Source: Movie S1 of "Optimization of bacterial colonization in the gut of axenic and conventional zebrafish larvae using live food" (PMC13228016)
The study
The authors test conditions for introducing fluorescent bacteria into the gut of zebrafish larvae, including the use of the motile ciliate Tetrahymena thermophila (about 50 µm long) as live food and possible bacterial carrier. Bacteria are followed by fluorescence microscopy and plate counts.

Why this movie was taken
It looks at the ciliates and bacteria themselves; no zebrafish larva is part of the caption. T. thermophila (strain CU428.2) was given E. coli expressing mNeonGreen from an arabinose-inducible plasmid. Green reports the bacteria; the ciliates carry no stated marker of their own. In the paper's pre-feeding protocol, washed ciliates and bacteria are mixed at 1:100 for 1 h and viewed on an inverted epifluorescence microscope; that this exact protocol was used here is likely but not stated. Single panel, green on black. Magnification, frame interval, duration and scale are not given, and no clock or scale bar is visible in the first and last frames.

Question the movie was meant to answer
Where is the bacterial fluorescence in relation to the ciliates, and how do the fluorescent objects behave over time?

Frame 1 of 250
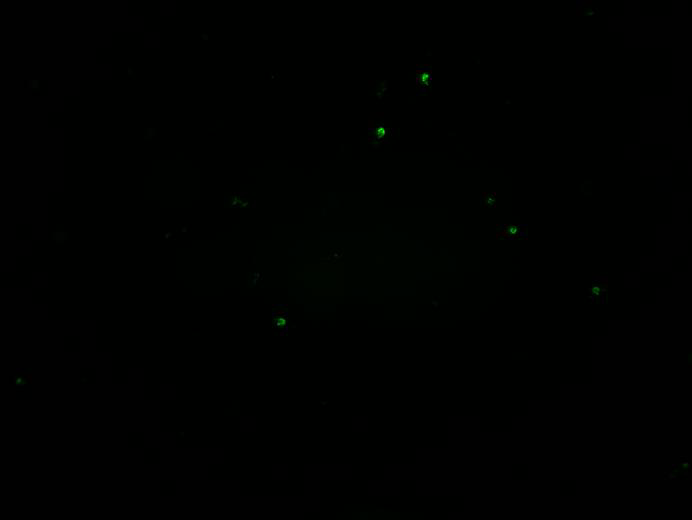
Tetrahymena is a filter feeder: cilia of its oral apparatus sweep bacteria into a funnel, where they are packed into food vacuoles (phagosomes). From other work, these vacuoles acidify, fuse with lysosomes, circulate through the cytoplasm, and release undigested remains at the cytoproct, the posterior cell "anus". A swimming ciliate could therefore carry many E. coli at once, which is what would make it a possible vehicle into the larval gut. The movie tests whether the bacterial mNeonGreen sits within the ciliates and travels with them.

In this frame the bacterial signal is already concentrated into about ten separate clusters, with little glow between them. Several of the brighter ones resolve into curved or ring-like groups of bright patches, as expected if E. coli are packed into several vacuoles of one ciliate, so feeding has probably already happened. Clusters differ in brightness, which may reflect how many bacteria each cell has eaten, how far digestion has dimmed the reporter, or simply focal depth.

The ciliates' own outlines are not visible, so ingestion is inferred: free bacterial clumps or bacteria stuck to a cell surface could look similar. Movement will help, since E. coli clumps should mostly drift, whereas ciliates swim fast along curved or spiralling paths.

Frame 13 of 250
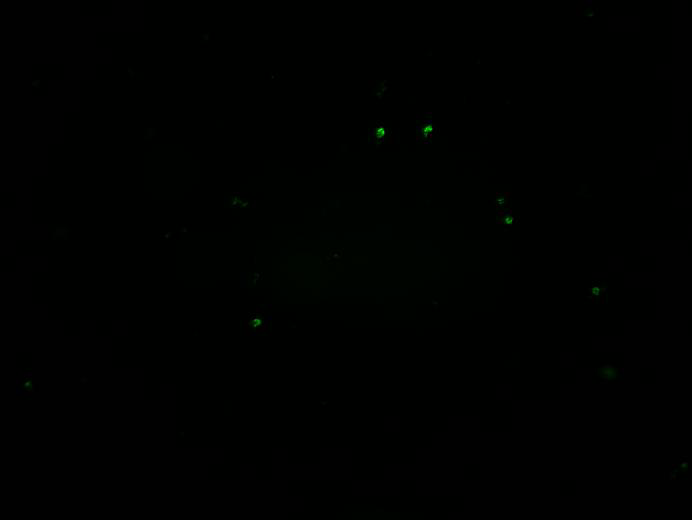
Several packets of E. coli are now moving independently, which is best explained by Tetrahymena swimming with bacteria on board. The brightest mover, near the top, travels steadily for several times its own width and draws level with a bright neighbour that stays put. Others move sideways, or toward each other, at different speeds, and an out-of-focus packet enters from the side and crosses faster still. Shared fluid flow would carry them all the same way, so each is probably propelled by its own beating cilia.

Within the movers, the bright patches stay together while their arrangement shifts, as expected if food vacuoles are seen from changing angles while the cell turns or rolls. This favours ingestion, though bacteria stuck to the cell surface would travel too.

The stationary packets remain ambiguous. The bright one may be a ciliate pausing, while the faint, unchanging ones could be bacterial clumps, egested remains or inactive ciliates.

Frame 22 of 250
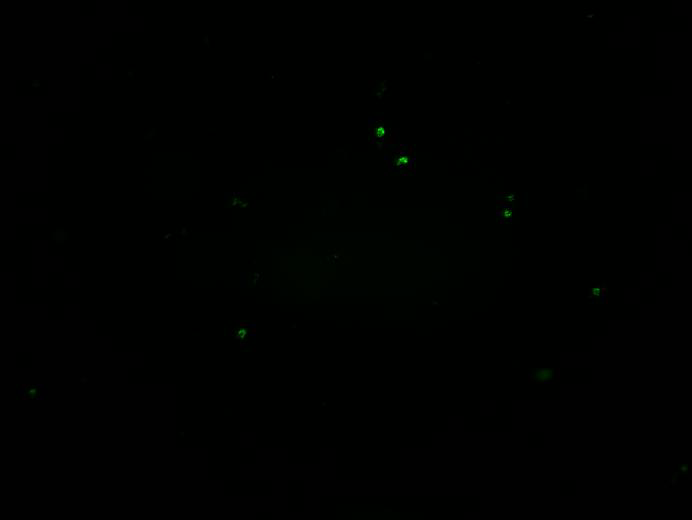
The loaded ciliates keep swimming on separate courses, and their E. coli stay with them. The brightest swimmer curves diagonally past its stationary neighbour at a fairly steady pace, its packet of bacteria remaining compact and leaving no visible trail. The out-of-focus swimmer is still fastest. Its path arches one way and then back, which fits part of the helix Tetrahymena traces as its oblique ciliary beat rolls the cell forward, though one arc could also be a simple turn.

On the right, two loaded cells pass within about one and a half packet widths of each other. The dimmer one slips by while the brighter one creeps the opposite way, and both keep their bacteria, so a close encounter alone transfers nothing visible.

The bright stationary packet now looks more like a live ciliate than a clump: its bacterial patches rearrange from an open crescent to a fuller ring while its position holds. The cell is probably rotating in place, since vacuole circulation (cyclosis) is usually slower, but without a frame interval the two cannot be separated. The faintest packets neither move nor rearrange, so they remain candidates for egested or free bacterial clumps.

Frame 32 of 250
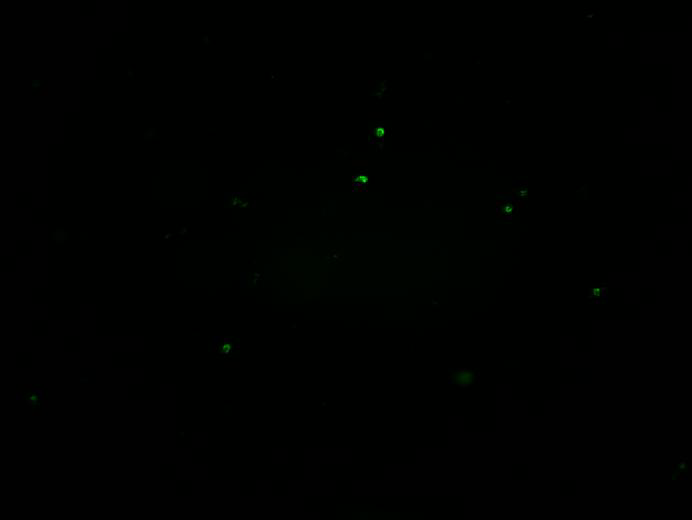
The loaded ciliates keep swimming without losing their E. coli, and the out-of-focus cell now gives better evidence of helical swimming. Its path dips, rises and dips again as it crosses, so the single arc seen earlier looks more like a repeating wobble than one turn, as expected if its oblique ciliary beat rolls it forward.

It covers nearly twice the distance of the brightest swimmer and almost four times that of the focused swimmer at lower left, both of which hold smoother courses. The focused cells may be gliding near the glass, where drag and ciliary contact slow Tetrahymena in other studies, while the blurred one swims in open fluid; that is a guess.

In the right-hand pair, the dimmer packet moves away while its brighter neighbour creeps slightly and its patches regroup into a ring. Like the bright stationary packet, it is probably a ciliate turning nearly on the spot. The faintest packets stay put, and no packet visibly sheds bacteria.

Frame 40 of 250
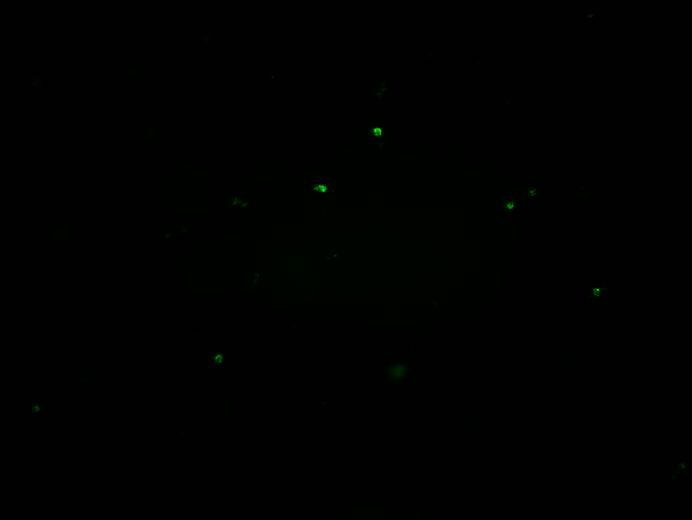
The loaded Tetrahymena keep swimming, and the way their E. coli are arranged now hints at how each cell is oriented. In the brightest swimmer the bacterial patches stay stretched along its course, with the strongest signal at the trailing end, as expected if vacuoles are strung along a cell moving lengthwise. That end may be where they gather before egestion, but new and old vacuoles cannot be told apart here.

The bright stationary packet instead shows a compact ring that opens into separate patches late in the interval while barely shifting. It may be a ciliate seen nearly end-on, with vacuoles around an unlabelled centre such as the macronucleus; that is a guess.

The out-of-focus cell rises and dips again, adding support for helical swimming. The lower-left swimmer covers only about a fifth of its distance, still smoothly, and the right-hand pair keeps separating. The faint packets remain fixed, and no swimmer visibly sheds bacteria.

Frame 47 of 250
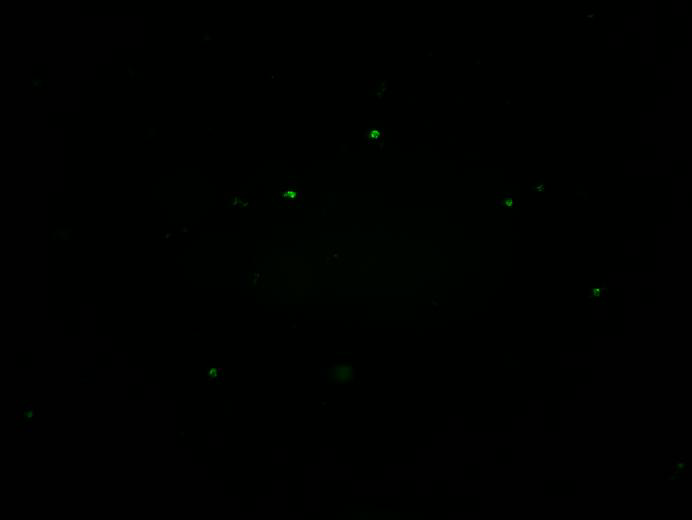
The Tetrahymena keep ferrying their E. coli, and the two fastest cells swim differently. The out-of-focus cell dips and climbs again, and its low points now recur every ten or eleven frames, so this is a regular wobble, as expected of helical swimming with body roll. In other work T. thermophila in open fluid always swims this way, and some cells go straight only after meeting glass (PMC8531007). The brightest swimmer covers a little over half the distance and carries its bacteria in a lengthwise arch, strongest at the trailing end, that bulges toward the same side throughout. A rolling cell should swing its vacuoles from side to side, so this one is probably gliding along a surface with little roll.

The bright "stationary" packet now creeps slightly as its ring regroups, while the brighter of the right-hand pair creeps in a different direction. Shared flow would not do that, so both are more likely slow, live ciliates than clumps. The faint packets stay fixed while cells cross the field, which suggests they are settled or attached. No swimmer visibly gains or sheds bacteria.

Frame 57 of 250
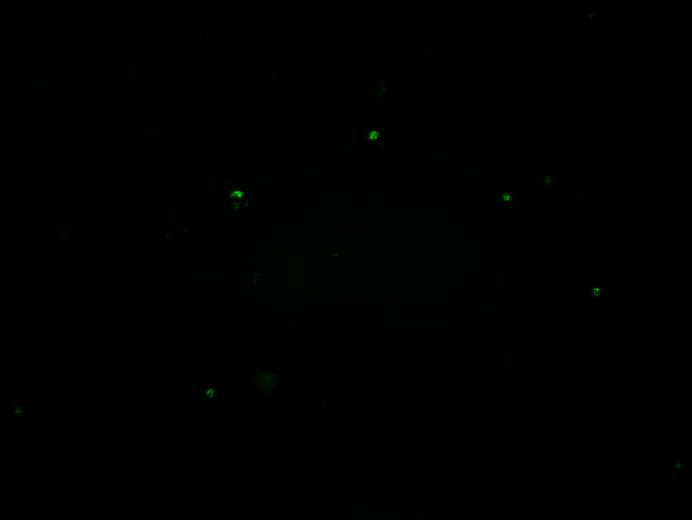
The brightest Tetrahymena runs into one of the faint fixed packets, pushes it round and slows. It quickens to about 6 units per frame on the approach (its packet of bacteria is roughly ten units across), then drops to 3 or 4 as its E. coli pass along the packet's edge. Within about four frames of its arrival the faint patches swing into a new arrangement without being carried off. The cell therefore touches the packet, or pushes it with ciliary flow, so the two lie at nearly the same depth. The packet also behaves as one loosely anchored body, such as a clump, egested material or an inactive cell. The ciliate may be deflected by the obstacle or slowing to graze on bacteria; Tetrahymena does browse on clumps in other work, but no uptake is visible.

The out-of-focus cell again dips and climbs, and its glow spreads and dims, so it is probably moving farther from the focal plane. That supports the idea that it swims in open fluid.

The lower-left swimmer continues smoothly, the right-hand pair separates further, and the bright slow cell keeps regrouping its bacteria nearly on the spot.

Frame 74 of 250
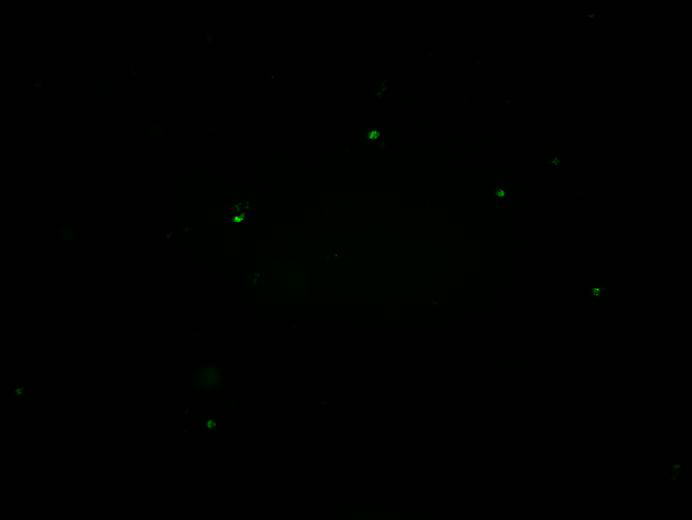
The brightest Tetrahymena now swims around the clump it has just pushed, carrying its E. coli through roughly a half circle from one side to the other. It moves at about 2 to 3 units per frame, below its cruising 4 to 5. Its arch of bacteria turns with the path, bulging outward throughout, so the cell keeps the same flank toward the clump without obvious rolling, as it did while cruising. It stays about one to one and a half packet widths from the clump's centre, so it is probably following the edge, perhaps browsing. The faint patches hold the arrangement they took up on first contact and do not visibly shrink, so no feeding is shown.

The out-of-focus cell also breaks its course: it slows, overlaps the lower-left swimmer, then turns sharply back. That swimmer continues on a smooth curve, so the two probably pass at different depths. The turn may be an avoiding reaction, though steeper swimming toward or away from the viewer could mimic the slowing. Neither cell visibly loses bacteria.

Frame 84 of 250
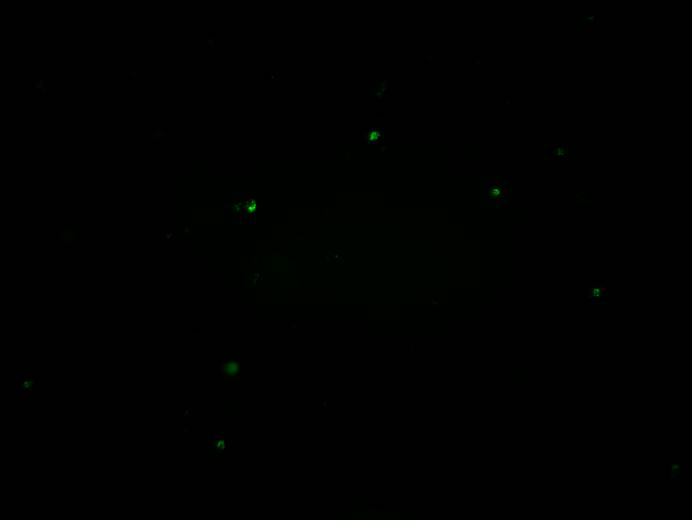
The out-of-focus Tetrahymena is swimming back up or down toward the focal plane: its E. coli glow contracts and brightens while its sideways speed falls from about 5 to under 2 units per frame. The two changes together suggest that much of its motion is now along the viewing axis. This favours the depth explanation for its earlier slowing, though the sharp turn could still have been an avoiding reaction. Its bacteria are still too blurred to resolve as separate patches.

The brightest ciliate rounds another quarter or so of the fixed clump at a steady 2 units per frame, less than half its cruising speed, its arch of bacteria turning with the path and still bulging outward. Such prolonged circling makes a chance pass unlikely and fits edge-following or browsing. It now overlaps some of the clump's patches, so their loss to feeding cannot be judged.

The lower-left swimmer travels on smoothly as its ring of bacteria opens into an arch, probably because the cell is turning. No cell visibly sheds bacteria.

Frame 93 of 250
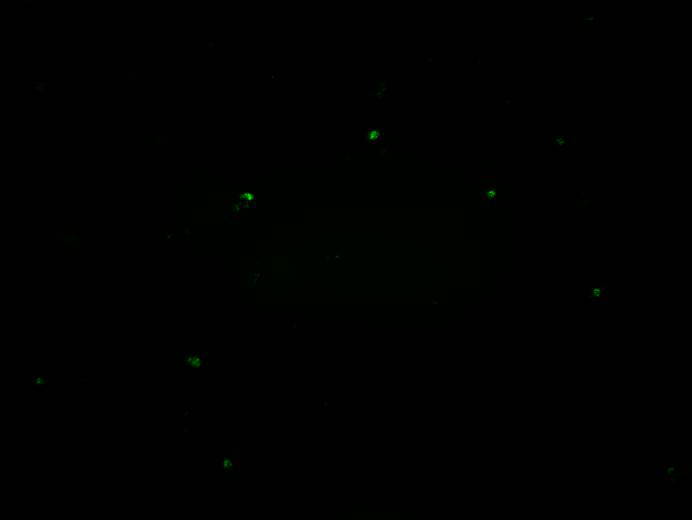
The Tetrahymena that had been out of focus reaches the focal plane and turns out to carry its E. coli in several separate patches, as expected of a cell with multiple loaded food vacuoles. The patches emerge from the blur as the cell, moving sideways at only 2 to 3 units per frame, speeds up smoothly to about 6 while it dips and climbs again. This supports the idea that its slowing was mostly motion along the viewing axis, followed by levelling off. It also weakens my guess that cells in focus are slow because they are near the glass; swimming state may matter as much.

The brightest ciliate rounds the next part of the clump, slowing to about 1 unit per frame with its arch still bulging outward, which again fits edge-following or browsing. Faint patches remain visible beside and behind it, so it has not cleared the clump wholesale, though some grazing is possible. The other swimmers keep their bacteria as they travel.

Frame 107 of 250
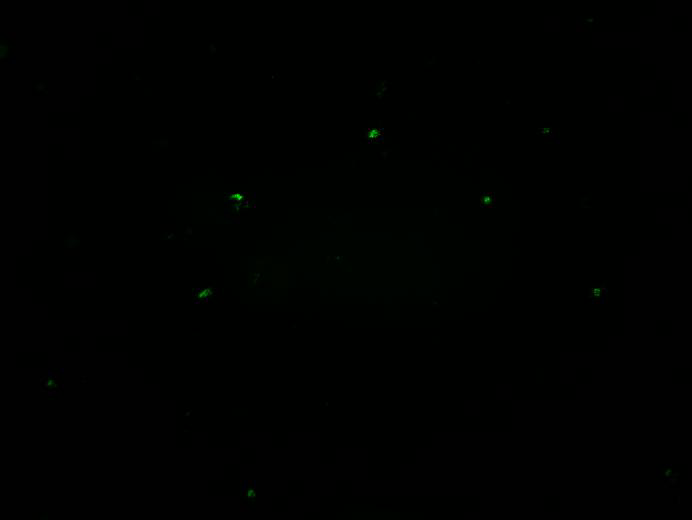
The brightest Tetrahymena completes a full circuit of the clump, bringing its E. coli back to the side where it first arrived about fifty frames earlier. It is now at its slowest, under 1 unit per frame, and its arched flank still faces outward. One whole turn at close range makes edge-following or browsing much likelier than a glancing pass. Faint patches persist beside it, so any grazing is slight.

The fast Tetrahymena that recently came into focus makes a smooth, broad turn, and its E. coli show which way the cell points. The separate patches narrow into an elongated packet whose long axis swings with the path. This is expected if the vacuoles lie along the body of a cell swimming lengthwise, with patches hidden behind one another in side view. The cell holds about 6 units per frame, easing to about 5 late in the turn. The up-and-down wobble is absent here, so it may have switched from helical swimming to gliding along a surface; that is a guess.

The lower-left swimmer travels on steadily, bacteria intact. A blurred glow appears at the far edge, probably another loaded ciliate entering out of focus.

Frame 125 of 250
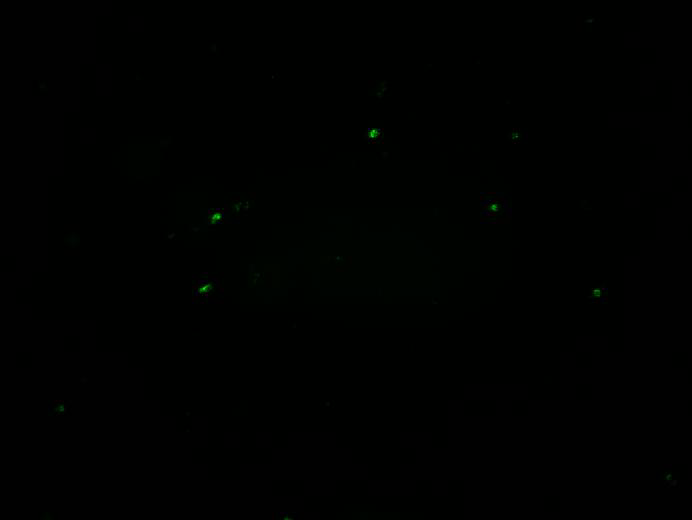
The fast Tetrahymena stops abruptly just after finishing its turn: it falls from about 5 units per frame to almost nothing within four or five frames, then stays put, its E. coli aligned in a streak. It neither blurs nor reaches a visible packet, so it probably changed swimming state rather than depth, perhaps by settling against the glass, where touching cilia nearly stop beating in a related Tetrahymena (PMC6284593).

The brightest cell does the reverse. It creeps a little farther round the clump at about 1 unit per frame, then swims off at about 3, still short of its earlier cruise. Its arch of E. coli shortens into a compact packet as it turns away, and the clump's faint patches are left in place, so it neither carried them off nor grazed them clear. Its slowness was probably a response to the clump, such as edge-following or browsing, not exhaustion.

The blurred newcomer crosses nearly straight at about 10 units per frame, the fastest yet, spreading and fading as it probably swims farther from focus. The lower-left swimmer reaches the edge of the field and is leaving. No swimmer visibly sheds bacteria.

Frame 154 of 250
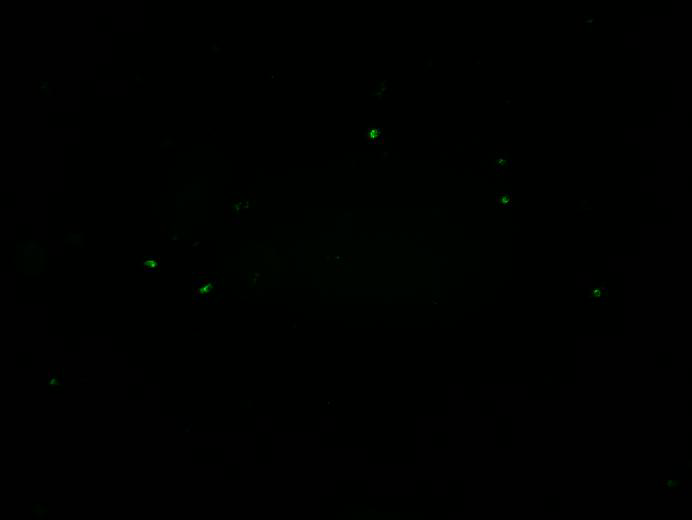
The brightest Tetrahymena swims steadily away from the clump, which supports the idea that its slowness there was a local response. It holds about 3 units per frame, still below its cruise before contact, passes the elongated cell nearly four packet widths away without slowing, and bends onto a flatter course, its E. coli strung along the path and again brightest behind. The clump it left keeps its faint patches in place.

The lower-left swimmer has left the field. Another, dimmer cell that has kept near the far left edge makes a smooth clockwise U-turn at about 2 units per frame, while the dimmer right-hand cell curves the opposite way and closes on its creeping neighbour. Opposite turns rule out shared flow. They could reflect cells gliding on opposite chamber surfaces, though that is a guess.

The elongated cell stays parked, its streak barely changing direction. The bright slow cell is now almost as still, its patches changing only slightly, so its earlier regrouping was a passing phase rather than constant turning. No cell visibly sheds bacteria.

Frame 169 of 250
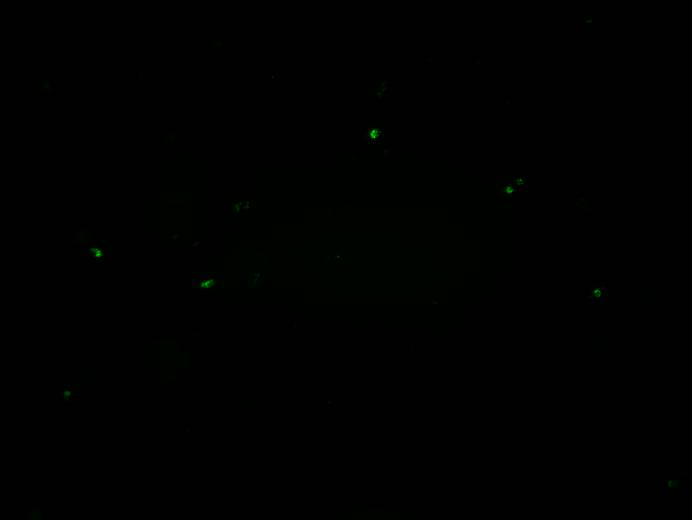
The loaded Tetrahymena keep changing course under their own power, each with its E. coli aboard. The brightest swimmer quickens from about 3 to over 4 units per frame, regaining its cruise from before the clump, runs nearly flat, then bends upward. Its arch of bacteria tilts with the new heading and stays brightest behind, further evidence that the vacuoles keep their places along the cell's axis.

The right-hand pair closes to about one and a half packet widths. The dimmer cell approaches its creeping neighbour at about 2 units per frame, but both packets stay distinct, with no visible transfer of bacteria. A chance approach is enough to explain this. The dim cell near the far left edge keeps curving, slightly slower.

The elongated cell still hardly advances, but its streak slowly tilts, so it is pivoting gently rather than fully parked.

Deep out of focus, one very faint glow crosses at roughly 11 units per frame while another seems barely to drift. If both are ciliates, depth alone does not set speed, which again points to swimming state.

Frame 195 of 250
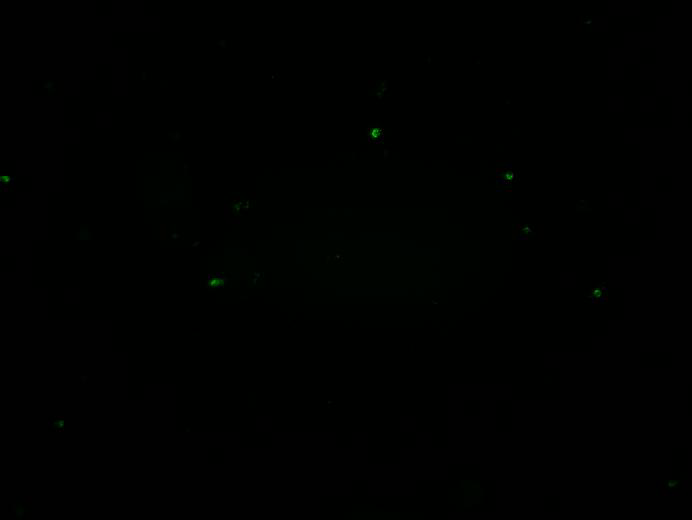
The loaded Tetrahymena go on swimming independently, and the close approach in the right-hand pair ends as a second pass. The dimmer cell comes within about one packet width of its neighbour and leaves at about 2 units per frame, without stopping. The neighbour creeps the opposite way at under 1 unit per frame. Each keeps its own E. coli, so no transfer is visible. Lasting contact would not be expected anyway: in other work, mating needs starved cells of complementary mating types (PMC12029339).

The brightest swimmer runs at about 5 units per frame, back at or just above its early cruise, and reaches the edge of the field with its bacteria still compact. Its visit to the clump evidently did not lastingly slow it.

The deep, blurred cell keeps crossing at 10 units per frame or more, and its glow tightens and brightens late on, so it is probably climbing or diving toward the focal plane.

The elongated cell's streak tilts one way and partly back, then the cell edges forward along its long axis, so it rocks rather than steadily pivots. The dim cell near the far left edge moves at about 1 to 1.5 units per frame. The clumps stay fixed, and no cell visibly sheds bacteria.

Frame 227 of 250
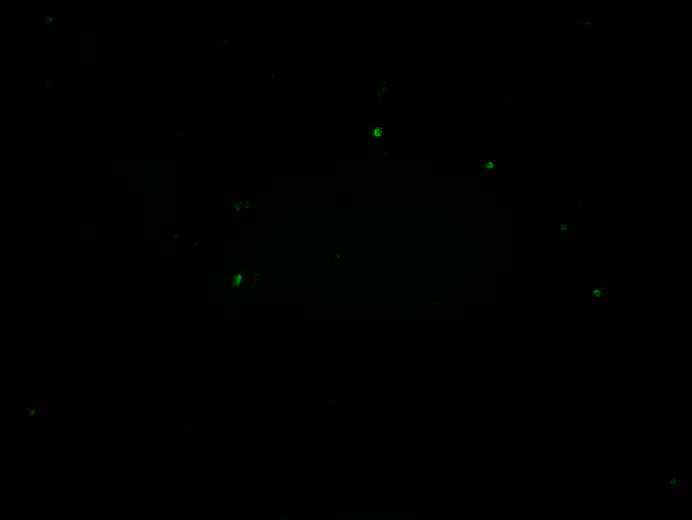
The cell that had been crossing deep out of focus reaches the focal plane and proves to be another loaded Tetrahymena swimming fast. Its E. coli glow sharpens from a blur into a compact packet without a break in its path, and it holds about 10 units per frame while curving across the field until it leaves. So the faint glows do include ciliates, and one cell keeps nearly the same speed in and out of focus. This weakens the idea that being in the focal plane is enough to slow a cell; swimming state explains the range better.

The elongated cell edges toward a fixed faint clump and pivots by roughly a quarter turn as it nears. Its streak turns the same way throughout, so it is no longer rocking. It moves partly sideways to the streak, as if reorienting beside an obstacle or beginning to browse, though contact is not clear.

The dimmer right-hand cell slows and turns, its bacteria resolving into a few patches, as expected of separate vacuoles. A dim packet enters near the far edge and creeps inward. The brightest swimmer has left the field. The clumps stay put, and no cell visibly sheds bacteria.

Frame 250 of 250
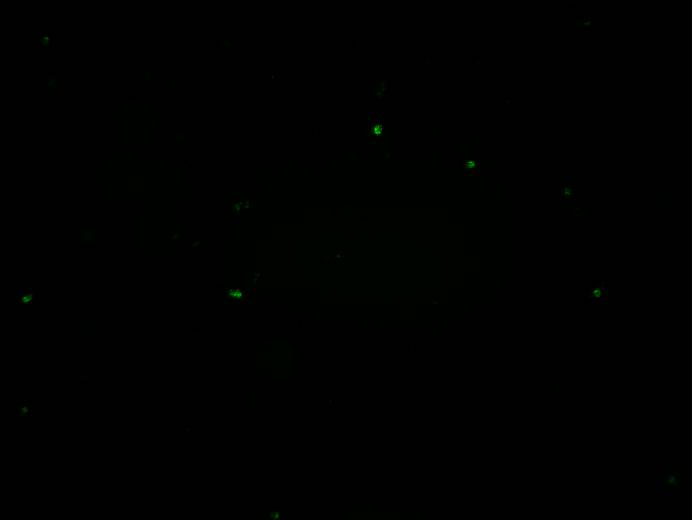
The loaded Tetrahymena end the movie as they began it, moving independently with their E. coli aboard. The elongated cell swings its streak through most of another quarter turn in the same direction while creeping less than 1 unit per frame, and the streak resolves into a row of patches, as expected of several vacuoles in one turning cell. It skirts the faint clump and draws away, leaving it unchanged, so browsing there looks less likely.

The dimmer right-hand cell travels nearly straight at about 2 units per frame, while its brighter neighbour goes its own way at roughly 1. The bright slow cell changes its patches slowly, almost on the spot. A dimmer ring-shaped packet near the right-hand pair has held its place and pattern throughout, so it could be an inactive loaded cell or a clump. A loaded newcomer enters from the side at about 4 units per frame; it could be the earlier brightest swimmer returning, but its identity cannot be established.

Overall, most of the brighter bacterial signal travels with ciliates, and no swimmer visibly sheds it. Ingestion is the best explanation, but without cell outlines surface attachment is not excluded, and neither bacterial survival nor delivery to larvae is tested.

